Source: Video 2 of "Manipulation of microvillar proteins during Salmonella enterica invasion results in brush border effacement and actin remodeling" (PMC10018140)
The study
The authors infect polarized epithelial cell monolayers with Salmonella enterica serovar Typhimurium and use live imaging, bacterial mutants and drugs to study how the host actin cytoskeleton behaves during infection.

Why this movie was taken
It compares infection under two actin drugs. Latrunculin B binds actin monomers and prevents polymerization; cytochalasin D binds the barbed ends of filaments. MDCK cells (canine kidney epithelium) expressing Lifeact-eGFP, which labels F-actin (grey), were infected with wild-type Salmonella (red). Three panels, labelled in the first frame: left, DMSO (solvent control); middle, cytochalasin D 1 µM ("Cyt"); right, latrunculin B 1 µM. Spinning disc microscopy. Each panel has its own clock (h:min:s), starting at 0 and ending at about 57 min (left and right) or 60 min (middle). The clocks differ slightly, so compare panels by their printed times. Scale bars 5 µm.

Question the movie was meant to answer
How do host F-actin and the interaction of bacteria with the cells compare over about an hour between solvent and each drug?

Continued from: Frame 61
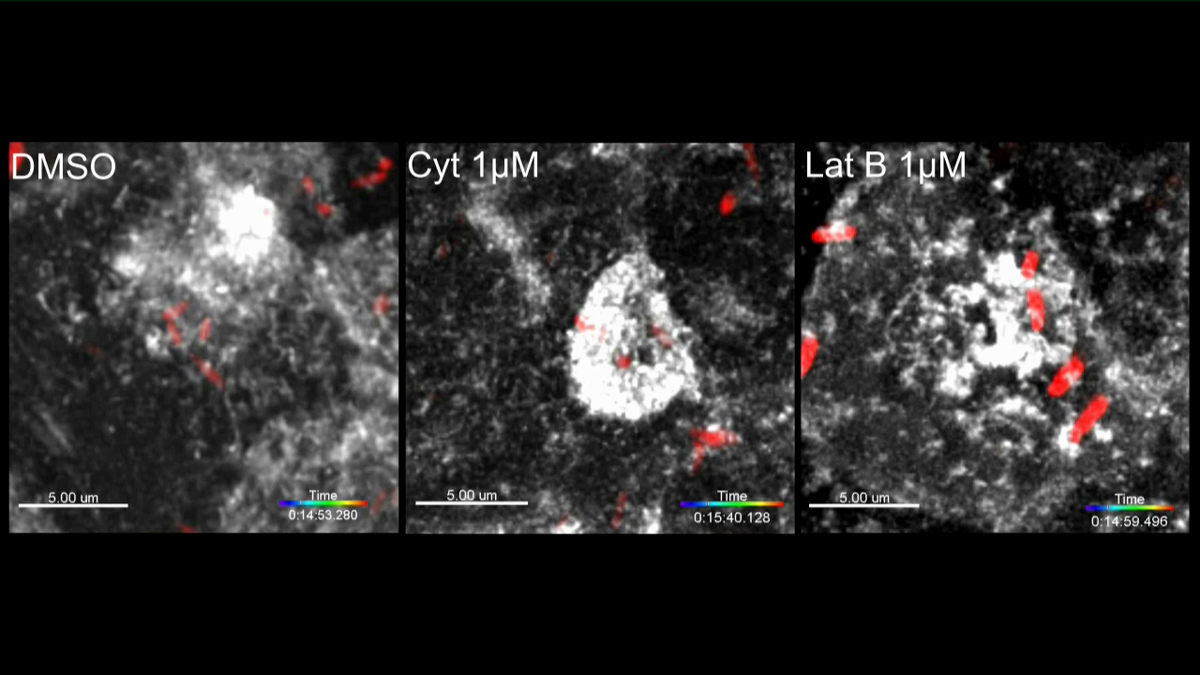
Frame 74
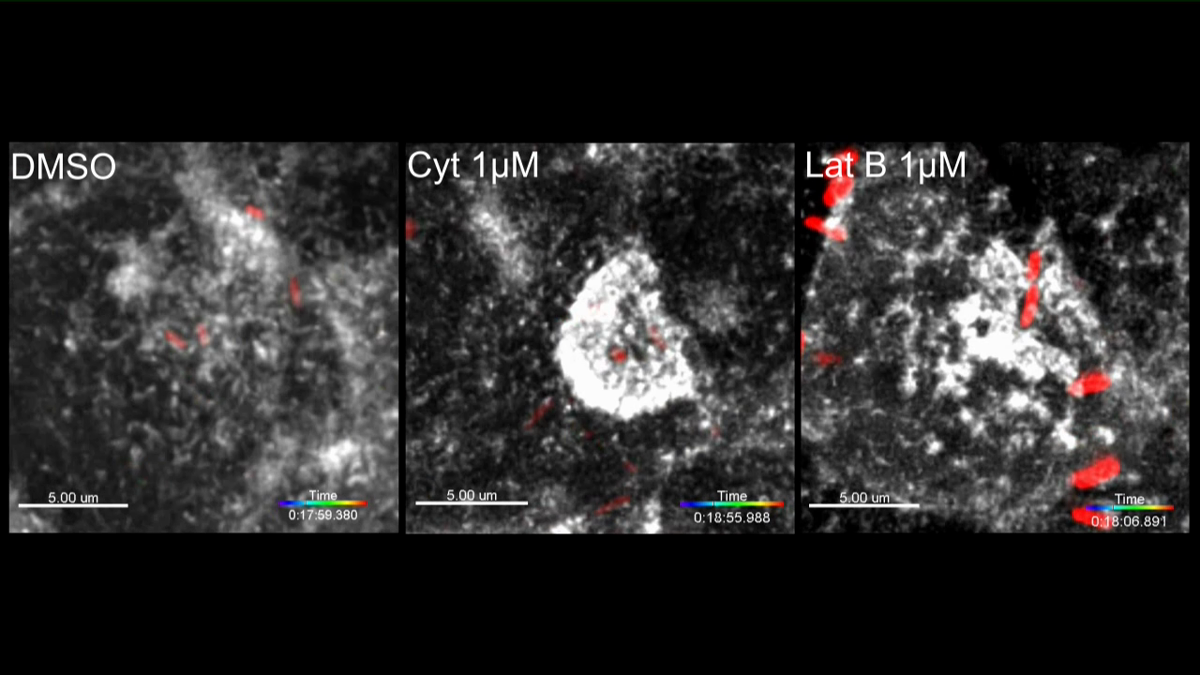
The DMSO cell finishes clearing its ruffle, but its surface does not simply return to the starting state. The dense core shrinks gradually to a diffuse patch by 17:59, so the whole ruffle takes about 16–17 minutes from assembly to disassembly. In its place lie short filaments and small rings rather than the dense fine puncta of time zero, and the signal away from the site regains only about two thirds of its first level. This suggests partial microvillar recovery; in other work, reticular F-actin replaces microvilli after ruffles retract (PMC11183102). A bacterium emerges at the core's edge from 15:30, where the second ruffle began, and stays there, possibly internalized. The two faint rods hold position for three minutes without an actin coat while brighter rods come and go, which supports internalization but does not prove it.

Under cytochalasin D, the collar persists at about 7.5 µm with its bacteria fixed inside, consistent with slow filament turnover. A bright rod holds to its outer rim from 16:19 to 18:16, then is no longer there; no separate cluster forms.

In latrunculin B, the collar fills its central gap and thickens toward the rod at its lower rim, so its actin is still remodelling. Its two end-to-end rods stay plainly visible between F-actin masses, suggesting stable attachment; no ruffle covers them.

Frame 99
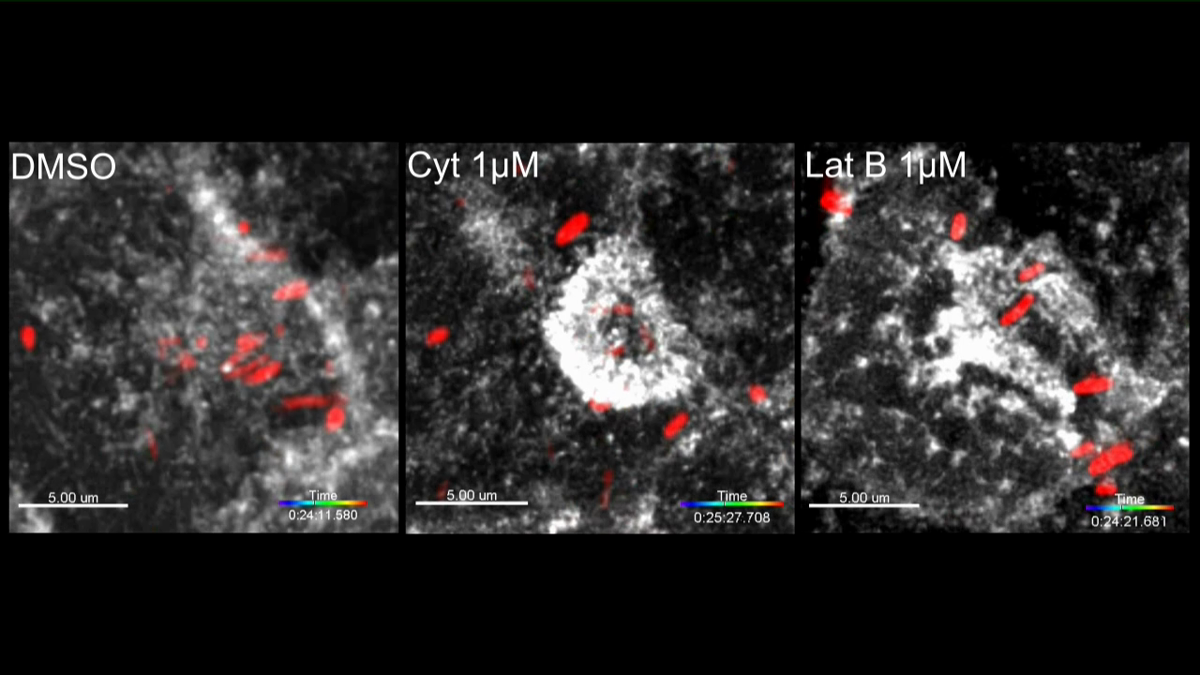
The DMSO cell keeps a sparse apical mesh with a sharper junctional F-actin belt, and its two faint rods still hold position, about 10 minutes after unmasking. A ring of F-actin about 1 µm wide encloses one of them from 22:20 to 23:34 and is gone by 24:11. A coat that closes around the bacterium and then disperses fits brief actin assembly on a vacuole, so it strengthens the case for internalization. By 24:11 a group of bright rods has arrived beside the old site without a new ruffle. The bacterium at the junction is the one unmasked from the ruffle core at 15:30, so it is a participant in the earlier response rather than a new visitor.

Under cytochalasin D, the collar slowly loosens into a broader, granular ring, about 7 by 7.5 µm, around a clearer centre. Its F-actin is therefore not frozen. Two more faint bacterial signals, side by side, become visible inside; rods visiting its rim trigger no new cluster.

In latrunculin B, the actin masses consolidate into a band reaching the fixed rim rod, while a thin F-actin mesh spreads beyond it. The two central rods, which attached separately at about 6 and 9 minutes, drift apart and stay uncovered, so stable attachment has still not become visible engulfment.

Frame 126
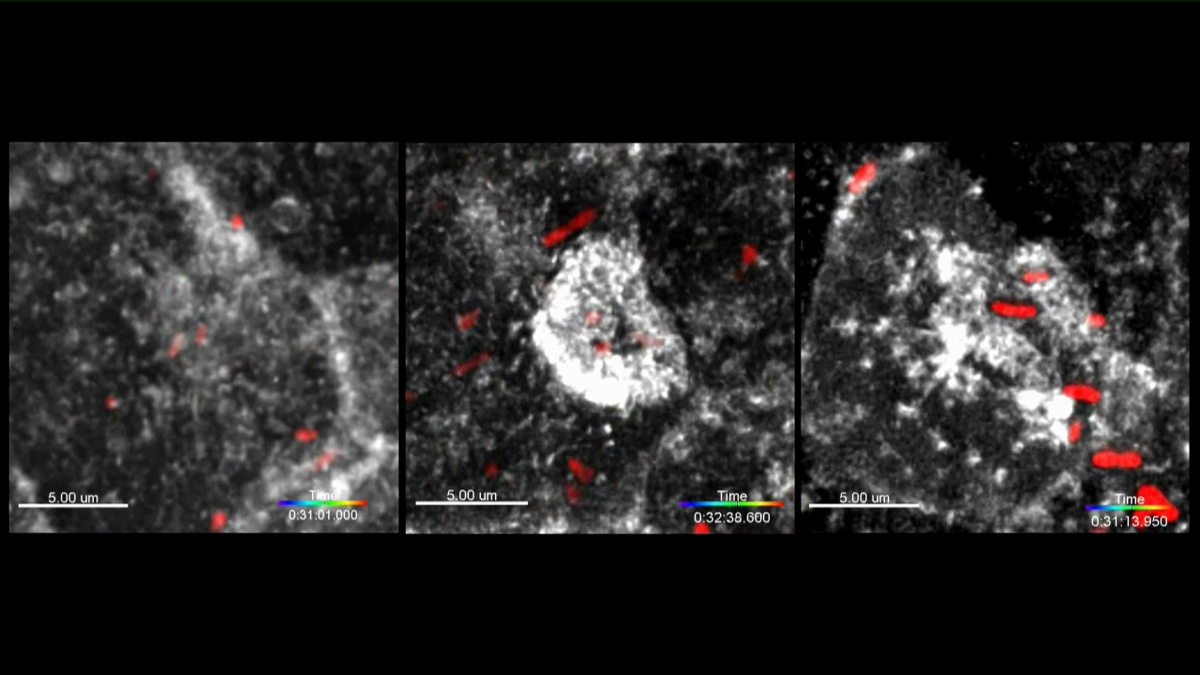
The DMSO cell has settled and stays quiet. The group of bright rods at the old ruffle site is gone by 24:48, so those bacteria had not attached stably. The two faint rods remain without a lasting F-actin coat, though a bright F-actin body about 1 µm wide sits beside them at 27:17 and a small ring at 30:23. Both are gone by the next images, so they are either brief actin assembly or passing fragments. The bacterium left at the junction by the earlier ruffle stays in place without renewed actin.

Under cytochalasin D, the collar stops loosening. It stays about 7–7.5 µm across but becomes lopsided, densest along one side, while its clear centre partly fills. F-actin is apparently still redistributing within a long-lived structure. Up to four faint bacterial signals hold fixed positions inside, whereas bright rods pivoting at its tip from 28:43 gain no collar.

In latrunculin B, the band thins while F-actin concentrates beside the fixed rim rod: a solid focus about 1.3 µm wide by 27:29 becomes a lobed cluster about 2.5 µm wide by 31:13. This is probably a second local response, using residual polymerization or gathered filaments. The rim rod and the central rods remain exposed, so engulfment is still not evident.

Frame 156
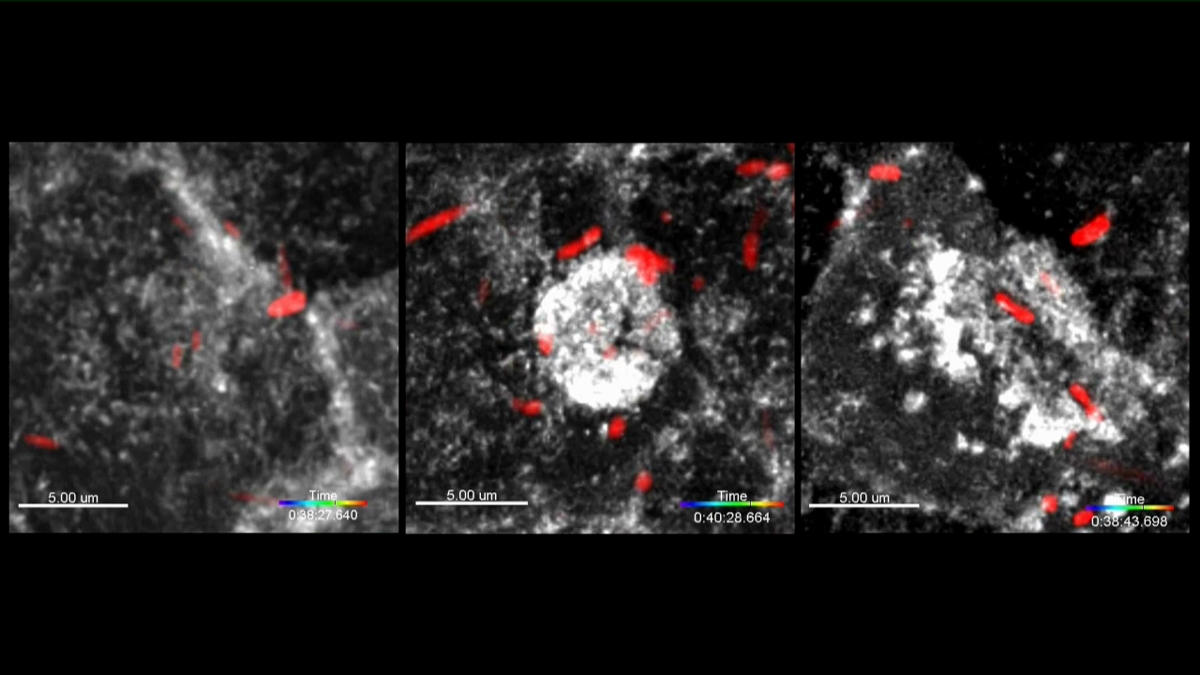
The DMSO cell stays quiet. Its two faint rods still hold position about 24 minutes after unmasking, with no lasting F-actin coat, and bright rods at the junction start no new ruffle.

Under cytochalasin D, the collar rounds up: its narrow tip draws in by about 36:30 and the teardrop becomes a disc about 6.5 by 7 µm, still densest at its base and with a small gap inside. F-actin probably contracts or redistributes, perhaps by myosin pulling, without disassembling. The faint internal bacteria barely move. A new rod lodges at the rim by 36:33 and is still fixed there at 40:28, with dense F-actin on its inner side only.

In latrunculin B, the focus beside the rim rod spreads into a looser patch about 3 µm wide, so that second response was also transient. The central, rim and junctional rods all turn gradually the same way, suggesting firm attachment to a shifting cell surface. One rod near the central rod dims and loses its outline within the F-actin mesh, the best hint yet of partial covering or uptake, though dimming alone cannot show it.

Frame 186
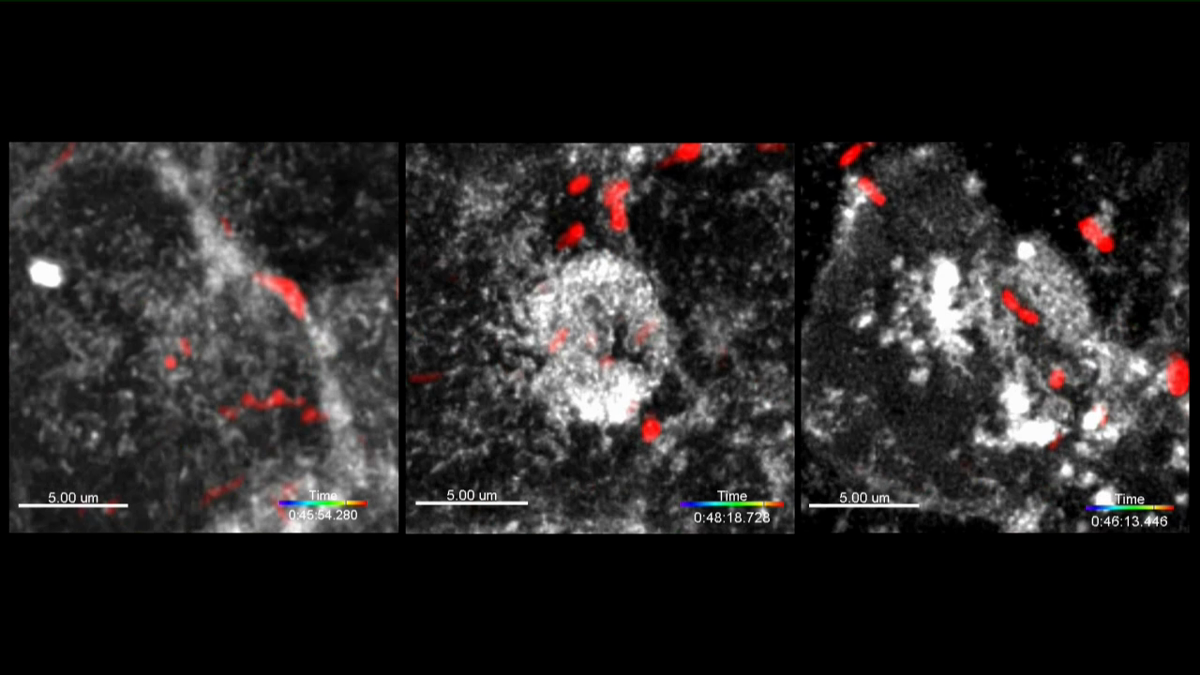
The DMSO cell stays in its post-ruffle state. Its two faint rods remain close together about 31 minutes after unmasking. They shift and turn slightly, one now looking rounded, which fits intracellular vacuoles but does not prove uptake. A bright, actin-rich body about 1.5 µm across appears by 39:42 and later moves or smears into an arc. It is probably a shed fragment or bleb, not a new ruffle.

Under cytochalasin D, the cell extends its disc around another bacterium. The rod lodged at the rim since 36:33 holds still while F-actin on its outer side roughly triples between 41 and 48 minutes, so the rod now lies within the disc and looks dimmer. The disc loses density at its base and becomes more granular as it widens, so filaments are spreading or newly gathered rather than contracting. Capped cells can thus still enclose a late arrival in actin, slowly and without sheets; other rods at the rim only visit.

In latrunculin B, the mesh breaks into denser foci. The rim rod pinches at its middle and separates by 43:44 into two short bodies, probably by division: one rounds up and pivots, the other stays lodged between bright actin foci. The central rod is narrowing at its middle too. The dimmed rod fades from view by 41:51, leaving uptake unresolved.

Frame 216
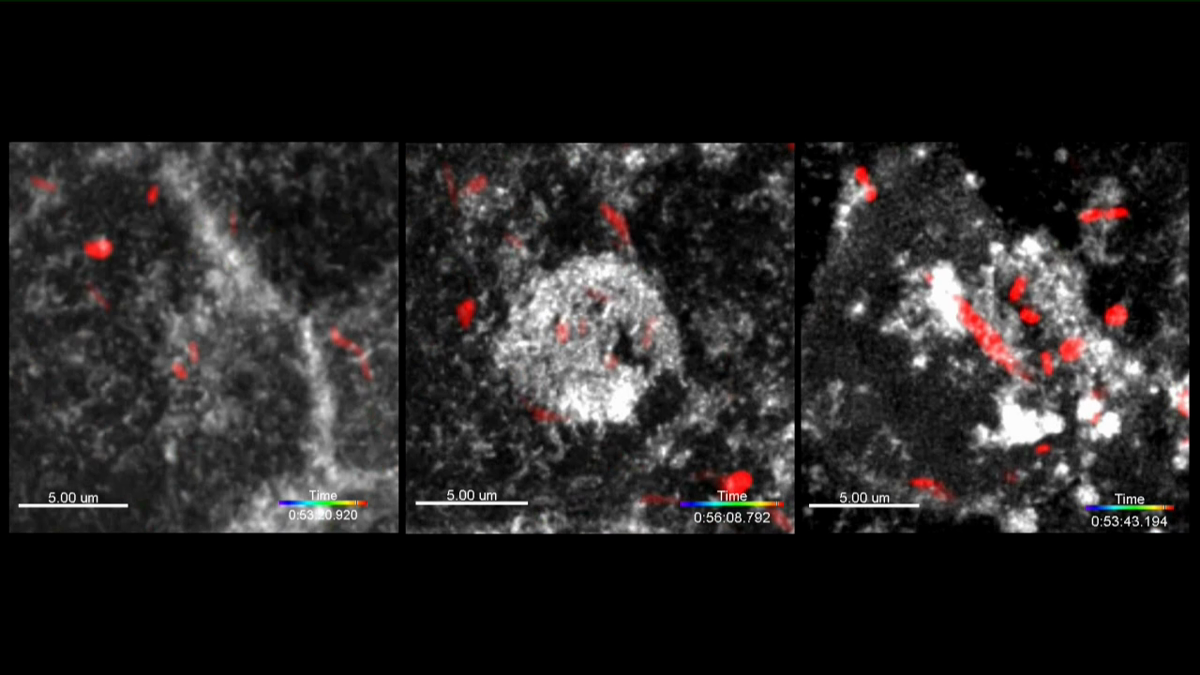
The DMSO cell stays in its post-ruffle state, with its two faint rods still paired about 38 minutes after unmasking. A small, bright F-actin spot sits beside them at 49:37 and 52:06 but not at 50:52 or 53:20. It could be short-lived actin assembly around an intracellular bacterium, or drifting debris. A swarm of bright rods at 52:06 is largely gone 75 seconds later and leaves no ruffle.

Under cytochalasin D, the disc broadens slightly to about 8 µm and becomes more uniform, while its gap shifts off-centre. The recently enclosed rod now lies well inside, with F-actin as dense outside it as inside. F-actin still redistributes slowly around nearly fixed internal bacteria, and brief visitors at the rim gain no collar.

In latrunculin B, the lower foci consolidate into a solid bar by 48:43. The central rod, about 2.5 µm long and deeply pinched at 47–52 minutes, separates by 53:06 into two bodies about 1 µm long that bend apart, so it has most likely divided while attached. The rounded half of the former rim rod pivots in place, and its other half stays clasped by actin foci. More bacteria arrive, including a long smeared signal. The central pair remains exposed, without a broad ruffle.

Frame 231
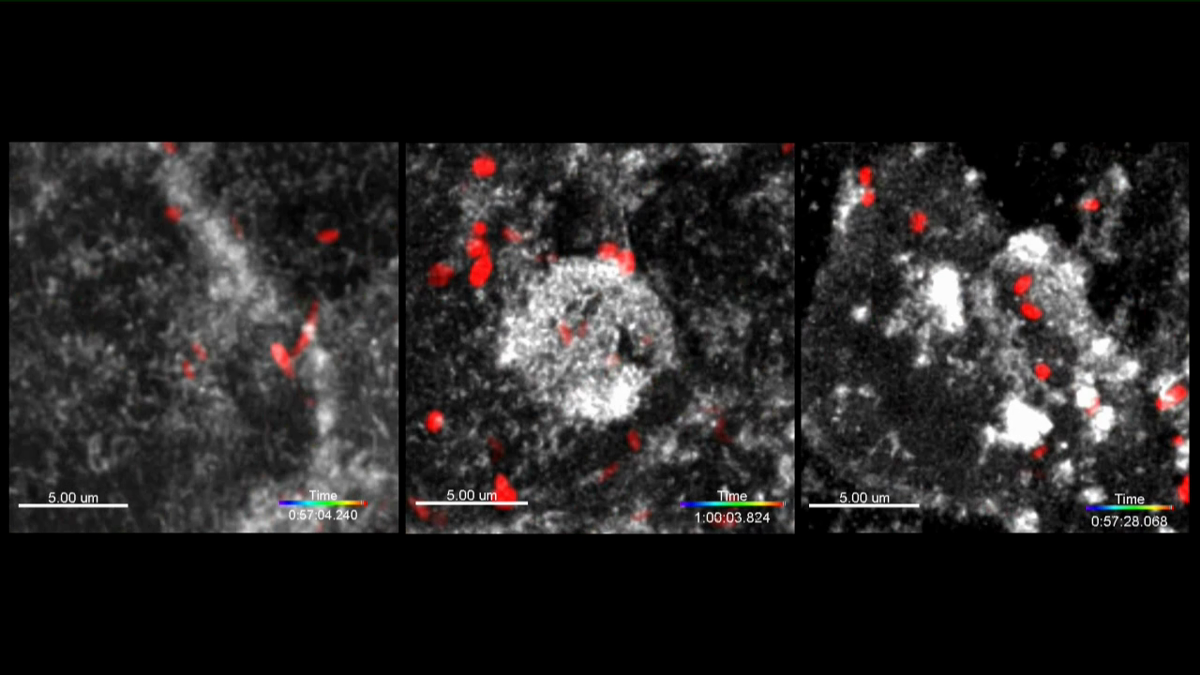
The DMSO cell ends the hour with a quiet cortex, while both drug-treated cells retain aberrant F-actin assemblies. In DMSO, the two faint rods remain paired about 42 minutes after unmasking. Bright rods crowd the old site at 55:50 and the junction at 56:27 without starting a ruffle, but such brief visits do not show that the cell has become unresponsive.

Under cytochalasin D, the disc stays near 8 µm with its gap open and its bacteria, including the late-enclosed rod, nearly fixed. Its persistence contrasts with the solvent ruffle's clearance within 17 minutes, suggesting that capping restricts spreading and slows disassembly. More bacteria gather at the rim by 1:00:04, still without collars.

In latrunculin B, the lower bar compacts from about 3.5 to 2.5 µm, mostly after 56:13, probably by filament gathering. The long bacterial signal is gone by 54:21, so it was a passing bacterium, while the two halves of the divided central rod stay attached and exposed. This cell formed only compact responses, with uptake unresolved.

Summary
Salmonella docks on the apical surface and, in other work, injects effectors that activate Rac/Cdc42 and Arp2/3, so branched actin pushes membrane around it. In DMSO, a ruffle appears around a docked doublet by about 1–2 min and spreads to about 13 µm by 5:35, while the same cell's apical F-actin dims by about half far from the site and neighbours do not change. A second ruffle starts at the border at 6:49–7:26, probably made by the dimmer neighbour. Retraction dominates from about 12 min. The ruffle collapses by 14:53 and is largely cleared by about 18 min, leaving a sparser, more filamentous surface. It unmasks two faint rods close to the original docking site, which stay paired there to 57:04 and are probably internalized; one briefly gains an F-actin ring (22:20–23:34).

Under cytochalasin D, F-actin gathers more slowly into a collar, without sheets. It merges around neighbouring bacteria to about 7 µm by 9 min, persists, and between about 41 and 48 min extends around another rod lodged at its rim, ending as a disc about 8 µm across at 1:00:04.

In latrunculin B, F-actin foci lie in the cell before any attached bacterium. Compact patches form beside attached rods from about 8:07 and loosen or consolidate repeatedly. Two exposed rods separate into two short bodies each (43:44 and 53:06), most likely by division. No broad ruffle forms.

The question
The movie answers partly. The solvent cell makes a large, fast, transient ruffle (7:26) that is largely gone within about 18 min and drains F-actin from the rest of its surface, which recovers only in part (31:01, 57:04). Cytochalasin D still allows a local response, but as a dense, sheet-free collar that holds bacteria almost fixed and slowly encloses more (7:50, 15:40, 48:19, 1:00:04). Latrunculin B permits only irregular clumps, while bacteria attach but remain largely exposed (14:59, 31:13, 57:28). So the drugs differ from each other as well as from solvent. Uptake is not resolved in any panel without depth or inside/outside staining. One field per condition, with differing bacterial contacts, cannot give frequencies.

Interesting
1. The cytochalasin D collar outlasts the solvent ruffle by more than 40 min yet keeps remodelling and can enclose a late arrival. Its persistence is clear; slow filament turnover or prolonged signalling are both possible causes. FRAP of fluorescent actin, Rac/Cdc42 biosensors and drug washout would separate them.

2. One ruffle lowers apical F-actin across the whole DMSO cell, but not in its neighbours. The drop is clear; whether the ruffle competes for a shared actin pool or effectors dismantle microvilli directly is open. Other work links microvillar loss to SopE (PMC11183102). Imaging microvilli with an ezrin marker, actin monomer sensors and *sopE* mutants would test this. The cell makes no new ruffle for about 40 min, but the rod at the junction was itself unmasked from the ruffle and other visits were brief; a wild-type-infected cell in another movie of this study ruffles again, so I doubt a general refractory state.

3. In latrunculin B, some rods stay attached for tens of minutes, two of them apparently dividing, and only some gain nearby F-actin. Attachment may therefore be separable from engulfment; I am moderately sure of the attachment, less of the failed uptake. Inside/outside antibody staining, gentamicin protection and type III secretion mutants would test it.

